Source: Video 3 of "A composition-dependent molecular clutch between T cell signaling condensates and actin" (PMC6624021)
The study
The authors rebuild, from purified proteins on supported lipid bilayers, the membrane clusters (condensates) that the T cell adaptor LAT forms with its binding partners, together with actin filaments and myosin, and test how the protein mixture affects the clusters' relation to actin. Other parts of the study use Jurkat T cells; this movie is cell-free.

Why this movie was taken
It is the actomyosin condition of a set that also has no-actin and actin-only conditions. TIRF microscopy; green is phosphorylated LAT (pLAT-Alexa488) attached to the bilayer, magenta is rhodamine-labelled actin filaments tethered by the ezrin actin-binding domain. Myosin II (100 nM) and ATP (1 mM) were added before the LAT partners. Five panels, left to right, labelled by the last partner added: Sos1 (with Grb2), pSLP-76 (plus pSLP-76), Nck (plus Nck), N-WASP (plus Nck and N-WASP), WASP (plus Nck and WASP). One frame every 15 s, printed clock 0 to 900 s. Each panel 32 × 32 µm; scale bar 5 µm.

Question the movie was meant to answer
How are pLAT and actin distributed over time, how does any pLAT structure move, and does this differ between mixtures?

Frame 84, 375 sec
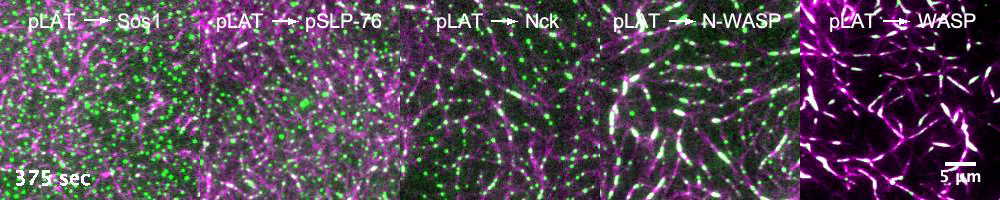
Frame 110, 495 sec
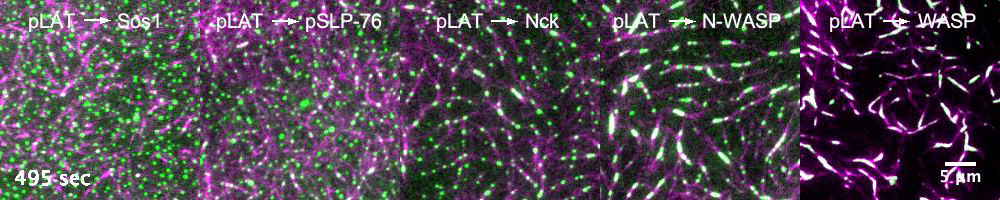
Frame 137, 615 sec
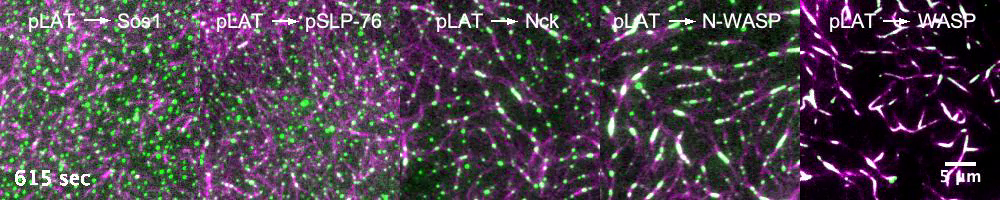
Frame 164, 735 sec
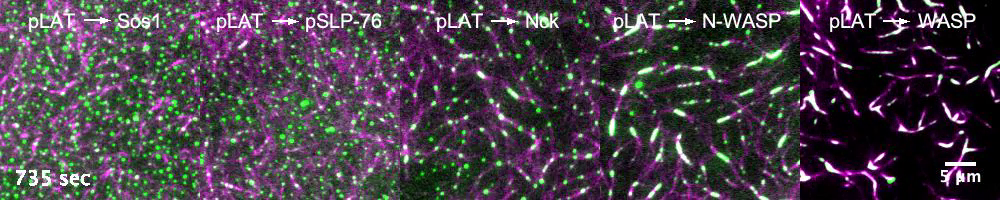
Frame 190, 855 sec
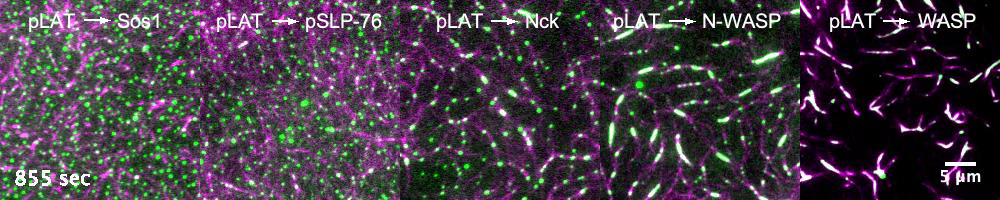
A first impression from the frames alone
A LAT cluster seems to lose its actin and round up, a natural test of filament adhesion as the shape-setter. Seen: this cluster, treated in the notes as an actin-free bystander, is an elongated oval with strong actin overlap until about 270 s. Its actin share then falls relative to LAT. It becomes teardrop-shaped with a tail at about 585-630 s and is a rounder, LAT-dominated dot from about 765 s. Neighbours that keep actin stay bent or rod-like. Inference: the filament was pulled out, severed or shortened, and the fluid condensate relaxed. The slow relaxation would suggest high viscosity or residual attachment. If clusters can change from actin-bound to free, adhesion is not a fixed property of the mixture.

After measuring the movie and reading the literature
A shrinking LAT cluster rounds, yet keeps actin
One small LAT cluster becomes rounder over ten minutes but still holds actin at the end, so it does not show a cluster rounding because it was freed, although across about 300 other clusters more actin weakly goes with a longer shape, as the paper's wetting picture already predicts.

The first reader saw a LAT cluster in the WASP mixture lose its actin and relax from an oval to a dot. The strongest test goes against that for this cluster: when it is roundest it still carries actin at about 0.8 of its LAT signal, whereas Sos1 dots, which do not wet actin, sit near 0.2.

The shape change is real but has two parts. Aspect ratio was about 1.75 until 420 s, 1.4-1.5 until 570 s, about 2.0 at 585-615 s, and about 1.3 at the end. Actin/LAT dipped at 450-555 s, also relative to neighbours, then recovered. The first rounding coincides with the start of that dip, which suits the reader; the second happens as the ratio rises, which does not. LAT fell by about half and the short axis never widened in the final rounding, so shrinkage or bleaching explains much of the roundness, and high viscosity is unsupported.

The stretch at 585 s came while a thin actin strand reached the cluster from the neighbouring bundle, and the cluster turned toward it. That suggested an outside tether sets the shape. Tested on other condensates, this failed: strand signal followed elongation in 164 of 299 tracks, and a strand rose in 47 of 101 stretch events, both chance levels. In the cluster itself the strand was present for 75 s before any stretch. The tether is one suggestive event with no established cause.

What did hold in the wetting mixtures counted (Nck, N-WASP and WASP, two movies) is the reader's general idea as a correlation: actin share followed elongation in 241 of 299 tracks, against 90 of 182 for Sos1. It is weak (median rho 0.17-0.26), pSLP-76 was also positive in one movie (69 of 107), and tracks in one field are not independent. Whether actin loss causes rounding is untested.

Video 4 points the same way: as actin contracts, WASP rods become dots, with elongated objects falling from 101 of 281 to 16 of 156. But objects inside asters rounded too and were not tracked individually.

The source paper states that these condensates wet and elongate along filaments, and its Fig 2 shows rods before and dots after contraction. It plots no shape history. Actin-set droplet shape is known for VASP droplets, and untethering on actin loss for TPM4. What is left is a weak correlation consistent with published wetting, plus one ambiguous cluster near the resolution limit. Low interest.

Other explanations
1. First reader's version for this cluster: actin lost, fluid relaxes. For: the first rounding (AR 1.7 to 1.4, 420-450 s) coincides with actin/LAT falling from 0.74 to 0.65, a dip also seen relative to neighbours; the wider trend; and in Video 4 WASP, detected compact clusters with AR above 1.8 fell from 101 of 281 (36%) to 16 of 156 (10%) during contraction, with dots left in actin-poor gaps. Against: it is roundest at an actin/LAT of about 0.8, when Sos1 dots have about 0.2; detrended rho 0.08; AR was already at its minimum at 450 s while the ratio fell until about 495-555 s. In Video 4, actin-rich objects rounded as well (AR 1.57 to 1.24), only 12 actin-poor ones were counted at the end, and objects were not tracked. About 15%. 
2. Strand tether stretches and releases this cluster. For: timing, direction and constant-LAT lengthening at 585 s. Against: the failed population test, the 75 s when the strand was present without stretch, and -0.52 at 140 degrees. About 12%. 
3. Mostly artefact. Bleaching alone does not give a dip and recovery relative to neighbours. Simulated chroma compression gives an actin-free dot only 0.04-0.13. Clipping and filaments hidden near black remain possible; raw channels are needed. About 8%.

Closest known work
Nearest: PMC6624021 itself (opened): wetting and elongation along filaments, with rod-to-dot change visible in Fig 2A. Left as new: only the weak within-track correlation of actin share with shape. 
PMC13039813 (opened, passages): VASP droplet aspect ratio set by internal actin, partly recovering; shorter filaments deform less. Same principle; 3D droplets with growing filaments. 
PMC11612400 (opened, passages): TPM4 condensates wet actin and become more distinct and untethered on depolymerisation; in cells, no shape trace in passages read. 
PMC13308056 (opened, passages): condensates bundle microtubules by capillary force; no release in passages read. 
PMC9120485 (search abstract only): shape relaxation of tactoids; different material.

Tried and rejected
Outside-strand rule: rejected for the population. Strand-loss events in Video 3: AR fell in 17 of 28 (Nck), 9 of 16 (N-WASP) and 7 of 9 (WASP), against 16 of 33 (Sos1) and 13 of 28 (pSLP-76); rounding without actin/LAT falling in only 3 of 9 WASP events, while LAT fell to a median of 0.67, so shrinkage confounds them. Ratio-loss events: AR fell in 20 of 24 (Nck), 5 of 6 (N-WASP) and 3 of 3 (WASP) in Video 3, and in 6 of 8 (WASP) but 1 of 2 (Nck) in Video 2; against 11 of 27 (Sos1) and 14 of 24 (pSLP-76) in Video 3. Contrary: pSLP-76, which does not wet, was also positive in Video 3 (69 of 107) but not in Video 2 (8 of 20), so overlap with actin may explain some of the trend; the cross-sectional link in the Video 3 WASP panel was near zero until 600 s. Lag analysis was dominated by slow trends and dropped. Video 1 bleed-through control failed: greyscale. Repeated frames removed. Not possible here: raw channels, filament cutting.

